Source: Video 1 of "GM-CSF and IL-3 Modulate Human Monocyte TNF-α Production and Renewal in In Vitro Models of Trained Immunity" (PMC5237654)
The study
The authors prime human CD14+ monocytes, purified from blood of healthy donors, with a cytokine or with LPS for 16-18 h, wash the stimulus out, rest the cells in complete medium until day 7, and then test their response to LPS. They ask how early priming affects the cells later.

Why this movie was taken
It follows cells during the priming and resting period. Here the priming stimulus is GM-CSF (5 ng/mL); companion videos use IL-3, M-CSF or LPS. Label-free digital phase contrast, 20x objective, one representative field of a 96-well plate, single panel; cells appear bright on a dark background, with no fluorescent marker. Images were taken every 60 min from day 1 to day 7 at 37°C and 5% CO2. The file has 185 frames, about 51 distinct, so the exact time per frame is uncertain. No clock or scale bar is evident.

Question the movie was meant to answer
What happens to the number, shape and coverage of the monocytes over the days of culture after GM-CSF priming?

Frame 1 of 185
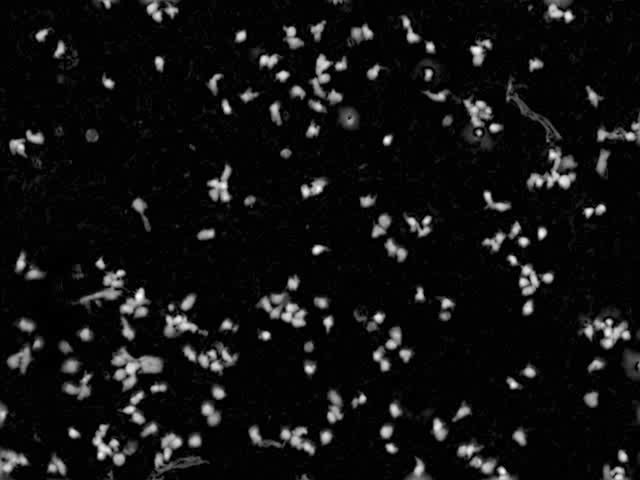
These are human CD14+ monocytes, blood cells built to leave the circulation, adhere and become macrophages or dendritic-like cells. In other work, cultured monocytes without a growth factor die by apoptosis, nearly all within about 3 days, and GM-CSF prevents this partly through ERK (PMC5833693); its receptor's shared beta chain also activates JAK2-STAT5 and PI3K. Here GM-CSF was given for only 16-18 h and then washed out, so the experiment asks whether a brief signal leaves a lasting programme, read as cell number, shape and coverage. Human monocytes are commonly considered non-dividing, yet a CD14+ subpopulation can proliferate in vitro, for example with M-CSF (PMC2688256). A gain in coverage could therefore come from spreading, growth or a dividing subset, and cell number has to be followed separately.

At this early point, around day 1, most cells are still compact, and their thickness gives strong phase contrast. They sit singly or in small clumps and cover only about an eighth of the field, which suggests adhesion to one another as well as to the plastic, although settling together could also produce clumps. Differentiation may be starting unevenly: some cells have pulled into teardrops with a short tail, and a few are long or broad and dimmer, as expected of a cell flattening its cytoplasm. The faint fibrous strips could be very thin spread cells or residue. Viability and cell identity cannot be read from shape alone.

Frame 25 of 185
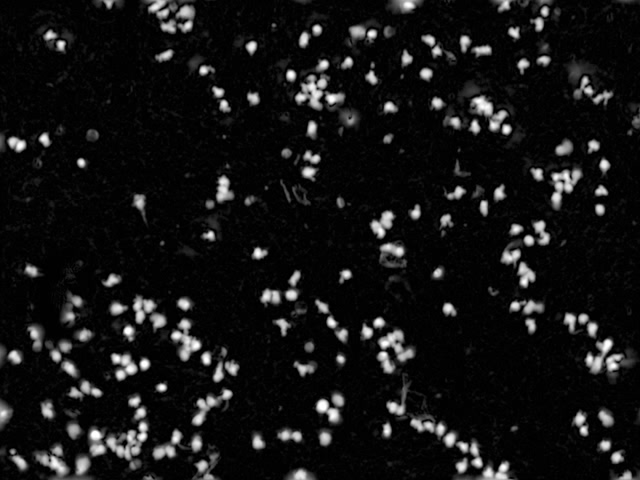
The monocytes stay numerous but have not begun a sustained spread. Most are now rounder and more compact, and several broad or drawn-out cells from the start are no longer recognisable. Early flattening was therefore reversible or limited to a few cells. With GM-CSF washed out, weaker adhesion and contractile actin could favour this rounding; stress is another possibility, since shape alone does not report viability.

The population is motile: clumps loosen, exchange members and re-form, and cells line up in short chains, while one tailed cell stays anchored throughout. This turnover fits crawling with transient contacts better than fixed aggregates. There is no clear loss of cells, consistent with survival outlasting the brief stimulus, although cells entering or settling could mask some deaths.

The thin fibrous forms appear in different places over the interval, so fixed residue is now less likely for most of them; they are probably very flat, motile cells.

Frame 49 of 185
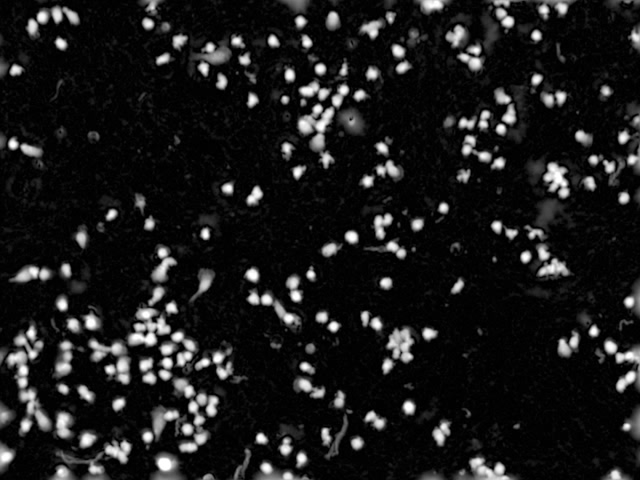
The monocytes still persist without their growth factor, and their number in the field begins to rise, by roughly a sixth over this interval. The lower-left area becomes visibly crowded, but the upper half gains cells as well while the lower right stays nearly level, so gathering from within the field cannot account for the increase. Division of a subset, entry across the borders and late settling all remain possible; no single division can be followed, because successive images are probably about 4 h apart. Within the crowd most cells remain compact, so mutual attraction or adhesion, perhaps through chemokines and integrins, matters more here than spreading.

One tight rosette in the lower centre keeps its place while its outline changes, and a looser group above also endures. My earlier emphasis on transient contacts therefore needs qualifying: some clusters are stable sites even if their members may exchange.

A minority has become larger and polarised, with a broad body narrowing to a tail, as in crawling or early macrophage-like cells. The long-anchored tailed cell has meanwhile lost much of its tail without moving; this could be retraction, but slow withering of a dying cell fits its complete immobility as well. Dim, shifting patches beside clusters are probably very flat cells, though defocus could contribute.

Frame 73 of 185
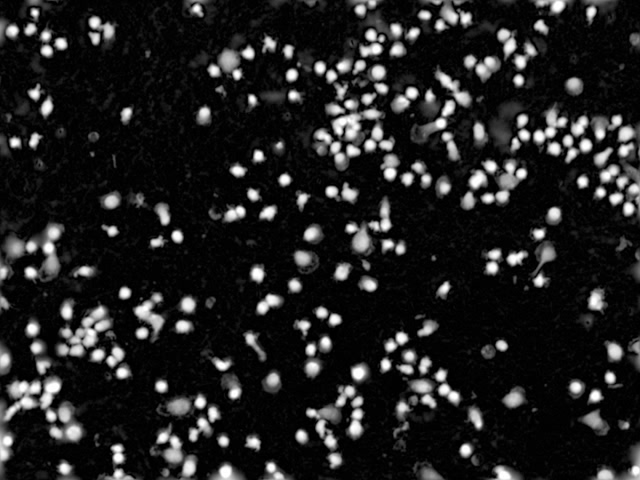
The monocytes keep redistributing, more of them now look enlarged, and their number goes on rising, by about a tenth over this interval. The lower-left crowd thins while a dense, loosely packed one builds in the upper centre and then at the upper right, so crowding marks a moving balance of migration and adhesion, probably guided by local cues. The gain on the upper right exceeds the loss at lower left, so redistribution within the field is not enough; division or entry across the borders must contribute.

Broader, less contrasted cells, some with a thin skirt or long tail, are now scattered among the compact ones, which suggests cytoplasmic growth and partial spreading in a subset, as in macrophage differentiation. Several sit inside rings of small cells, perhaps acting as adhesive or chemokine-secreting centres; chance gathering is possible. The small cells' identity remains unproven.

The tight lower-centre rosette has opened into looser groups, so that "stable site" was only temporary. The once-anchored tailed cell has dwindled to a small, dim, tailless body at exactly its old place. A cell that had merely retracted its tail would be expected to round up or crawl away, so this is probably a dying or dead cell, and some death accompanies the overall increase.

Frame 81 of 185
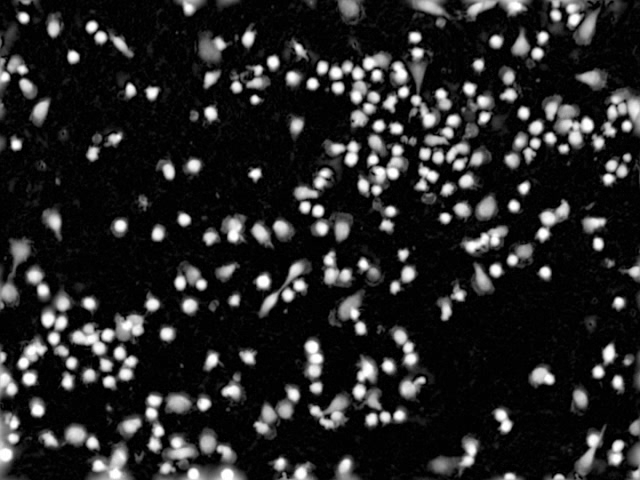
The monocytes in the upper-centre crowd are dispersing locally without leaving it. The tight clump there has opened into a broad field of mostly separate, rounded cells that has merged with the neighbouring group, while the crowd at lower left persists. Cell-cell adhesion is therefore probably weak enough for crawling to break contacts, even if shared cues or better adhesive ground keep cells nearby.

More of the larger cells, meanwhile, are polarised: teardrops and wedges with long tails are now scattered through the field, as expected when the front advances and the rear detaches slowly. This suggests stronger attachment and cytoskeletal remodelling in a subset, consistent with macrophage differentiation but not proof of it. Two elongated bodies near the centre are joined by a thin bridge; one stretched cell or two touching cells is as plausible as late division.

Rings around enlarged cells have mostly opened or been absorbed, which weakens my idea of lasting organising centres. Cell number edges up rather than falling, so separation of clumps is not being offset by loss.

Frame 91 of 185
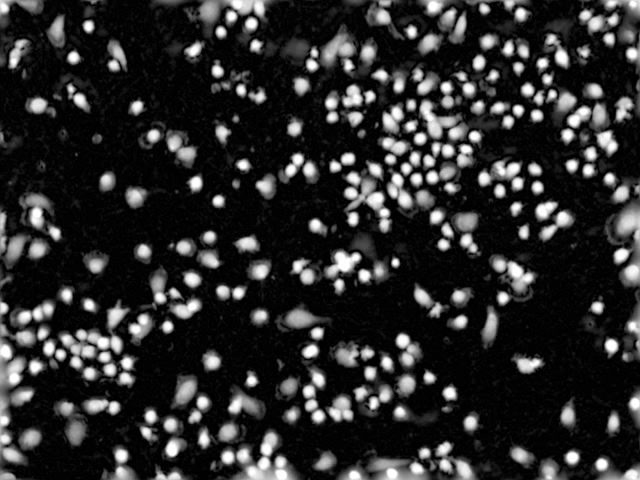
The monocytes become more numerous, by about an eighth over this short interval, and every region of the field gains cells, most of all the upper-right crowd. Growth spread this widely favours a general process, such as division of a subset or continued settling, over gathering at one place; movement across the borders could still contribute. Most cells are compact, so widespread spreading has not yet followed the brief GM-CSF signal.

The enlarged cells now seem to behave differently from the compact ones. Small cells in the upper-centre crowd have changed neighbours so thoroughly that few can be followed, while one broad, rounded cell at its lower edge shifts only slightly. This would fit firmer adhesion over a larger footprint, as in a maturing macrophage, but one cell cannot establish a rule. Another large cell, below the centre, appears to have crawled leftward with its narrow tail trailing, so enlargement does not prevent migration. The tail is probably the rear, still held by adhesions while actin extends the front.

Contacts also tighten again: the loose central group has drawn into a small knot with a piled-up core, and the lower-left crowd has a denser patch. Opening of clumps is therefore not a one-way trend. The bridged pair is gone; daughters parting after division and two touching cells parting would look alike at these intervals, so its nature stays open.

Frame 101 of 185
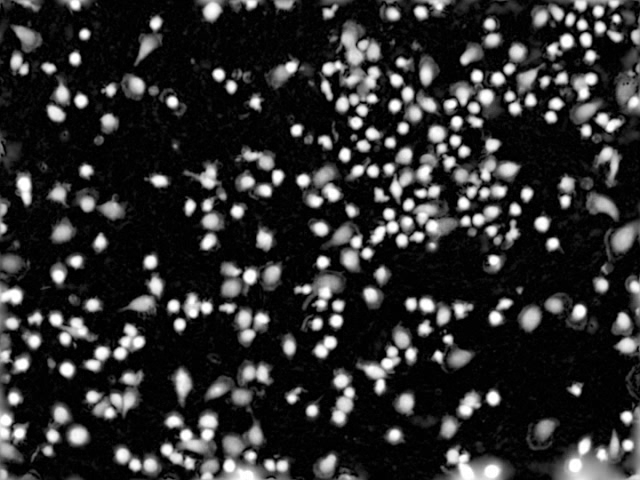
The monocytes are loosening their tight groups again while staying close together. The central knot first opens into a small ring beside an elongated, enlarged cell, then into a loose string next to a broad, skirted one. The dense lower-left patch opens around a bare middle and then disperses, and the upper crowd spreads into a wider field. Locomotion is probably outcompeting weak cell-cell adhesion, although fading chemokine cues could do the same.

Enlarged cells with teardrop bodies or thin skirts now occur in most regions, suggesting that partial macrophage-like spreading is reaching more of the population, though compact cells still dominate. Their behaviour varies: one very broad cell at the right border barely moves, as firm adhesion would predict, whereas the large cell below the centre can no longer be identified with confidence. Size alone therefore does not predict anchorage. Number shows no obvious fall, so survival after the brief GM-CSF exposure still appears to hold, with migration across the borders unresolved.

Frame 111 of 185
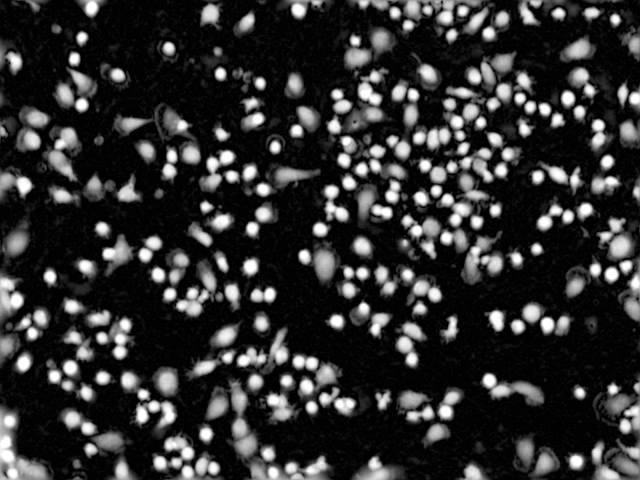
The monocytes are evening out across the substrate, and partial spreading is reaching more of them. The upper crowd loosens into separate cells, while the formerly sparse upper-left area gains enlarged wedge-shaped, tailed and skirted cells. Cells there may have matured in place or crawled in; their paths cannot be resolved.

The broad cells at the left and right borders, and probably one below the crowd, stay almost in place while compact neighbours rearrange. This strengthens the case for firmer integrin-based anchorage in some macrophage-like cells, though other large cells still move. Shape remains plastic: a long, thin process reaching a compact cell left of centre disappears, probably by retraction, and a stretched cell at lower right bends while staying in roughly the same area.

Below the centre, a cluster assembles and then breaks up, again showing weak, reversible contacts. Cell number is level over this interval while the typical cell body grows by about a seventh, so the small gain in coverage here comes from enlargement; this says nothing against division during the earlier rise.

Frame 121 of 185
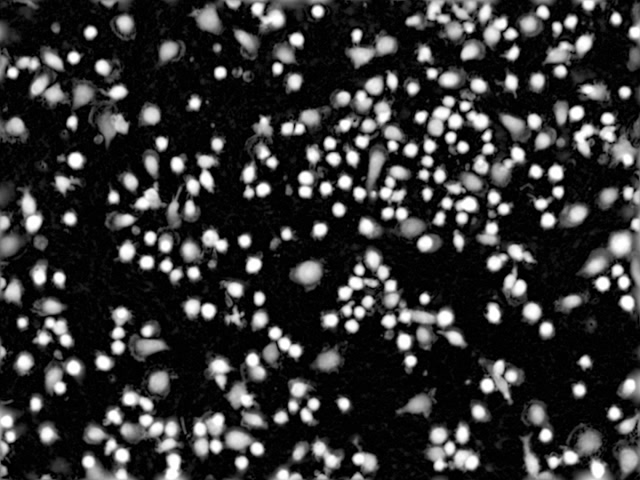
The monocytes keep exchanging neighbours, but whether they hold on or crawl does not follow from size alone. In the left half, three compact cells stay stacked in a column while the cells around them rearrange, so firm contact is not reserved for the enlarged cells as I had leaned toward. Enlarged cells also differ. Those at the left and right borders and one at lower left barely move, whereas a long club-shaped cell inside the upper crowd advances slowly with its wide end leading and its tail behind. This fits actin-driven protrusion in front and slow release of adhesions at the rear.

Shape remains plastic: the broad cell below centre changes from a tall oval to a rounder form, probably by retracting its edges. Thin skirts and fringes mark many broader cells, consistent with membrane ruffling and partial macrophage-like spreading. Compact cells meanwhile gather into new loose groups below centre and near the lower border. No obvious loss in number is evident, and compact cells still dominate.

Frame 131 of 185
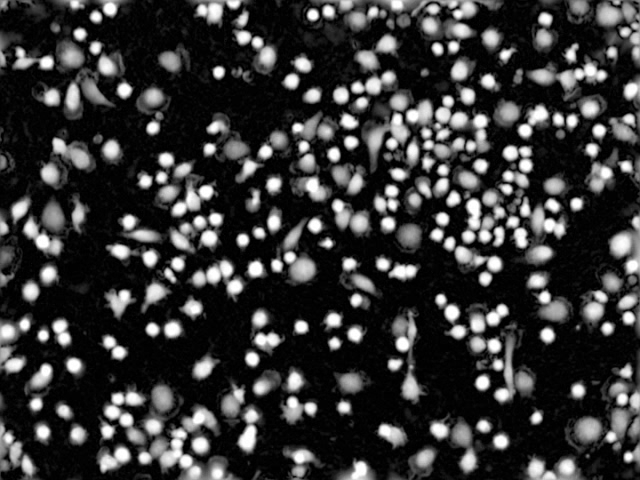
Firm attachment and spreading are becoming clearer in individual monocytes while the compact cells keep trading contacts. At the lower edge of the upper crowd, one enlarged cell stays in place and changes from an oval to a broader, dimmer disc with a ragged fringe. Its path is traceable, so this is probably in-place flattening by actin-driven protrusion and new integrin adhesions, as in macrophage maturation. The club-shaped cell continues its slow advance, its front now fanned out and its tail still trailing.

Contacts among compact cells remain weak: the groups below centre and near the lower right disperse, while cells pack more closely in the lower right of the crowd. The three-cell column has also broken up, so that contact was only temporary.

Two very long, thin forms appear below and to the right of centre late in the interval, probably stretched cells or trailing processes. A few tiny dim bodies in the crowd could be fragments from dying cells, but cell number shows no obvious fall.

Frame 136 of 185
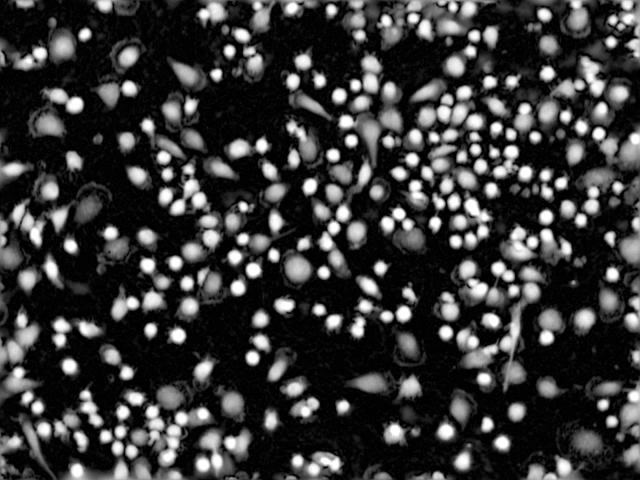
Partial spreading advances in a second traceable monocyte. The broad cell near the lower-right corner stays almost in place while its body dims and its ragged fringe widens, probably as actin-driven lamellae extend and new integrin adhesions hold them. The flattened cell at the lower edge of the upper crowd and the round one below centre also hold position, so firm attachment persists in these macrophage-like cells.

Others remain motile or polarised: teardrops and wedges are now common in the upper left and centre, while the club-shaped cell moves only slightly, its tail still trailing. Of the two long thin forms, the one nearer the centre is gone, although a compact, spiky cell remains at its lower end, which favours a retracted or detached process. The other has lengthened and thinned, probably under tension.

Compact cells in the upper crowd exchange neighbours and loosen, while those at lower left stay clustered. Tiny dim bodies persist in the crowd, so limited death remains possible, but the population shows no obvious decline.

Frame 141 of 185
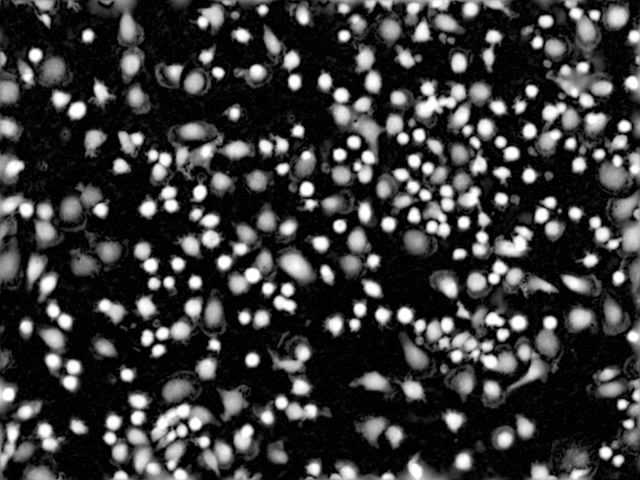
The monocytes are still alternating between gripping and crawling, and shape change now reaches even cells that hold their place. The round, anchored cell below centre stretches into a tilted oval without moving away, as if traction from its adhesions pulled it along one axis, while the cell near the lower-right corner dims further and becomes more ragged. That fits continued flattening, though loss of cell content cannot be excluded.

Other enlarged cells right of centre show a broad, thin fringe at one end and a narrow opposite end, probably an actin-driven front and an adhering rear. The club-shaped cell hardly advances, and its tail shortens. The long thin form is replaced by a wedge with a tail, so it was probably a stretched cell that partly retracted.

Compact cells thin out in the upper crowd while tight groups form below it and at lower left. Fewer tiny dim bodies remain in the crowd; drift or uptake by macrophages could explain this. Cell number shows no obvious fall.

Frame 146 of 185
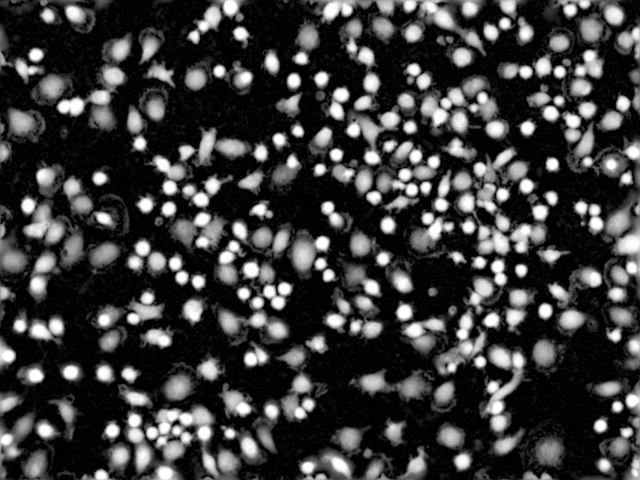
The monocytes again break and remake contacts over a single time step, probably about 4 h, while some macrophage-like cells hold their ground and others move. The tight group below the upper crowd loosens, yet compact cells at lower left pack into a small knot ringed by larger ones. Weak, reversible adhesion with local attraction would explain both.

The ragged cell near the lower-right corner has crawled roughly its own body width inward and is now an even, dim disc with a fine fringe. This supports an intact, spread cell, makes the loss of content I raised earlier less likely, and shows that extreme flattening does not pin a cell down. The flattened cell at the edge of the crowd shifts only slightly as compact cells press against its rim.

Other cells reshape quickly. The tilted oval near the centre turns upright, and the tailed wedge at lower right becomes a slender, curved form, probably as adhesions release and re-form. Broad, thin fringes now flank cells at far left and near the right border, consistent with actin-driven lamellae. A bright body within one right-border cell may be an overlying or engulfed cell; phase contrast cannot distinguish them. Cell number shows no obvious fall.

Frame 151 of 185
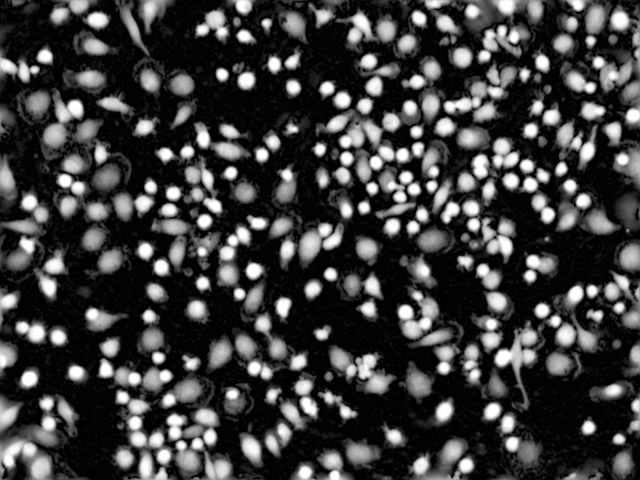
Spreading and crawling continue side by side in the monocytes, while their tight contacts again prove temporary. The flattened cell below the upper crowd broadens into a smooth, dim oval with a thin rim as the compact cells that pressed on it move off, so its anchorage probably does not depend on them. The upright oval near the centre also stays, tilting only slightly.

To its lower right, a cell has a wide, curved veil at one end and a tapered rear, as expected of an actin-driven lamella opposite a slowly detaching tail. The slender form at lower right gives way to a spindle with a long trailing process, probably the same cell reshaped.

The lower-left knot opens into a looser group mixed with enlarged cells. Below centre, a small lobed clump appears; it could be apoptotic blebbing or several tiny cells pressed together. Even so, cell number shows no obvious fall, and partly spread cells remain numerous at upper left.

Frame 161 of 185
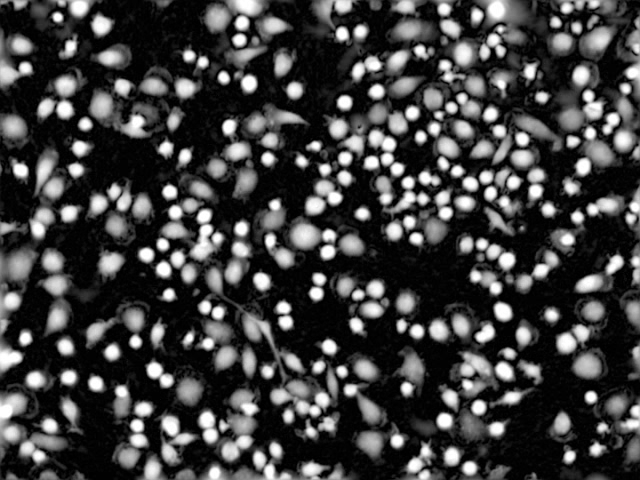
The monocytes' firm anchorage now looks reversible even in the best-spread cells. The flattened cell below the upper crowd keeps its place but draws in its thin rim as compact cells gather around it again. The ragged disc at lower right keeps crawling toward the centre, so a very flat cell can also travel. Rim retraction and adhesion turnover probably underlie both changes.

The veiled cell right of centre moves first toward its veil and then upward as the veil swings that way, if it is traced correctly, which is consistent with an actin-driven leading lamella. A cell left of centre stretches into a long form with thin processes on both sides of a wedge-shaped body, probably pulled between distant adhesions, though touching cells could contribute. The earlier lower-right spindle first lengthens and is then gone, probably shortened into a wedge.

The lobed clump below centre is no longer recognisable, leaving death there unproven. Compact cells keep regrouping, and number shows no obvious fall.

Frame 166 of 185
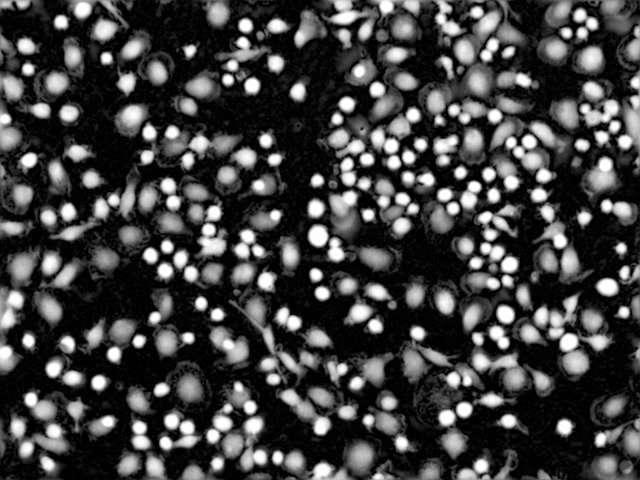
Spreading resumes in several of the larger monocytes, so the rim retraction noted last time was a phase of protrusion and withdrawal rather than lasting loss of grip. The flattened cell below the upper crowd shifts only slightly and regrows a broad skirt, while a round cell at lower left stays put and widens its ragged fringe. Actin-driven lamellae held by new integrin adhesions would explain both.

The lower-right disc, if traced correctly, moves farther toward the centre and becomes a very thin, lacy sheet. This probably reflects extreme spreading, but without a clear cell body, loss of content is again possible.

Meanwhile, the long form left of centre shortens as its upper process pulls back, consistent with release of a distant adhesion. Veiled, wedge-shaped and tailed cells now fill more of the formerly sparse area right of centre, through migration, reshaping or both. Compact cells remain abundant and number is nearly level over this interval, so the local gain in coverage is mostly spreading and rearrangement; it does not bear on whether cells divided earlier.

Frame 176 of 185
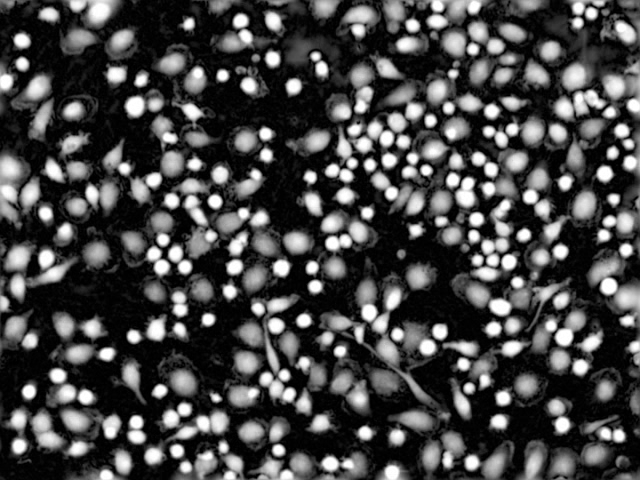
The larger monocytes keep extending and remodelling while holding on at selected points. The lacy sheet at lower right, if traced correctly, drifts toward the centre and regains a thicker, dim body with a ragged fringe. That favours an intact cell that had spread extremely thin and makes the loss of content I raised last time less likely. The round, fringed cell at lower left barely moves, so its anchorage lasts.

Below and right of centre, a long form with thin processes appears, and then a still longer, branched one lies nearby. It may be the same cell stretched between distant adhesions, though overlapping neighbours could add to its length. The spindle left of centre turns more upright and shortens, probably as old attachments release.

A small group of compact cells left of centre persists throughout, so some of these contacts outlast a few frames. Enlarged cells now fill more of the lower half, but many compact cells remain and number shows no obvious fall: maturation is still partial.

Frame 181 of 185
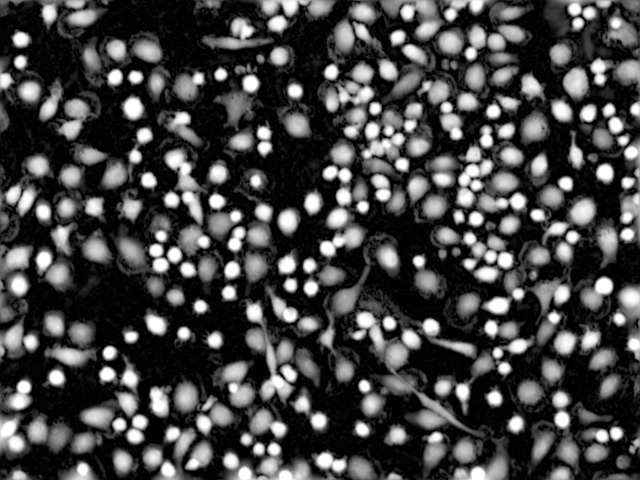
The larger monocytes are still exchanging grip for movement, and even long-lasting attachments are being remodelled. The round cell at lower left, if traced correctly, loses its wide fringe and shifts slightly downward, so I overstated how lasting its anchorage was; it probably withdrew its actin-rich lamella as adhesions turned over.

The long, branched form below centre is replaced by a slender cell displaced down and to the right, with thin processes at both ends, and a separate branched cell nearer the centre. Overlapping neighbours therefore probably contributed to its earlier length. The spindle left of centre stays stretched in place, as if held at both ends.

In the sparse upper left, a dim, star-shaped cell and a slender form appear, probably well-spread cells that arrived or reshaped there. Compact cells tighten into a knot in the upper crowd, while the small group left of centre persists. A few tiny dim bodies could be debris from limited death, but cell number shows no obvious fall.

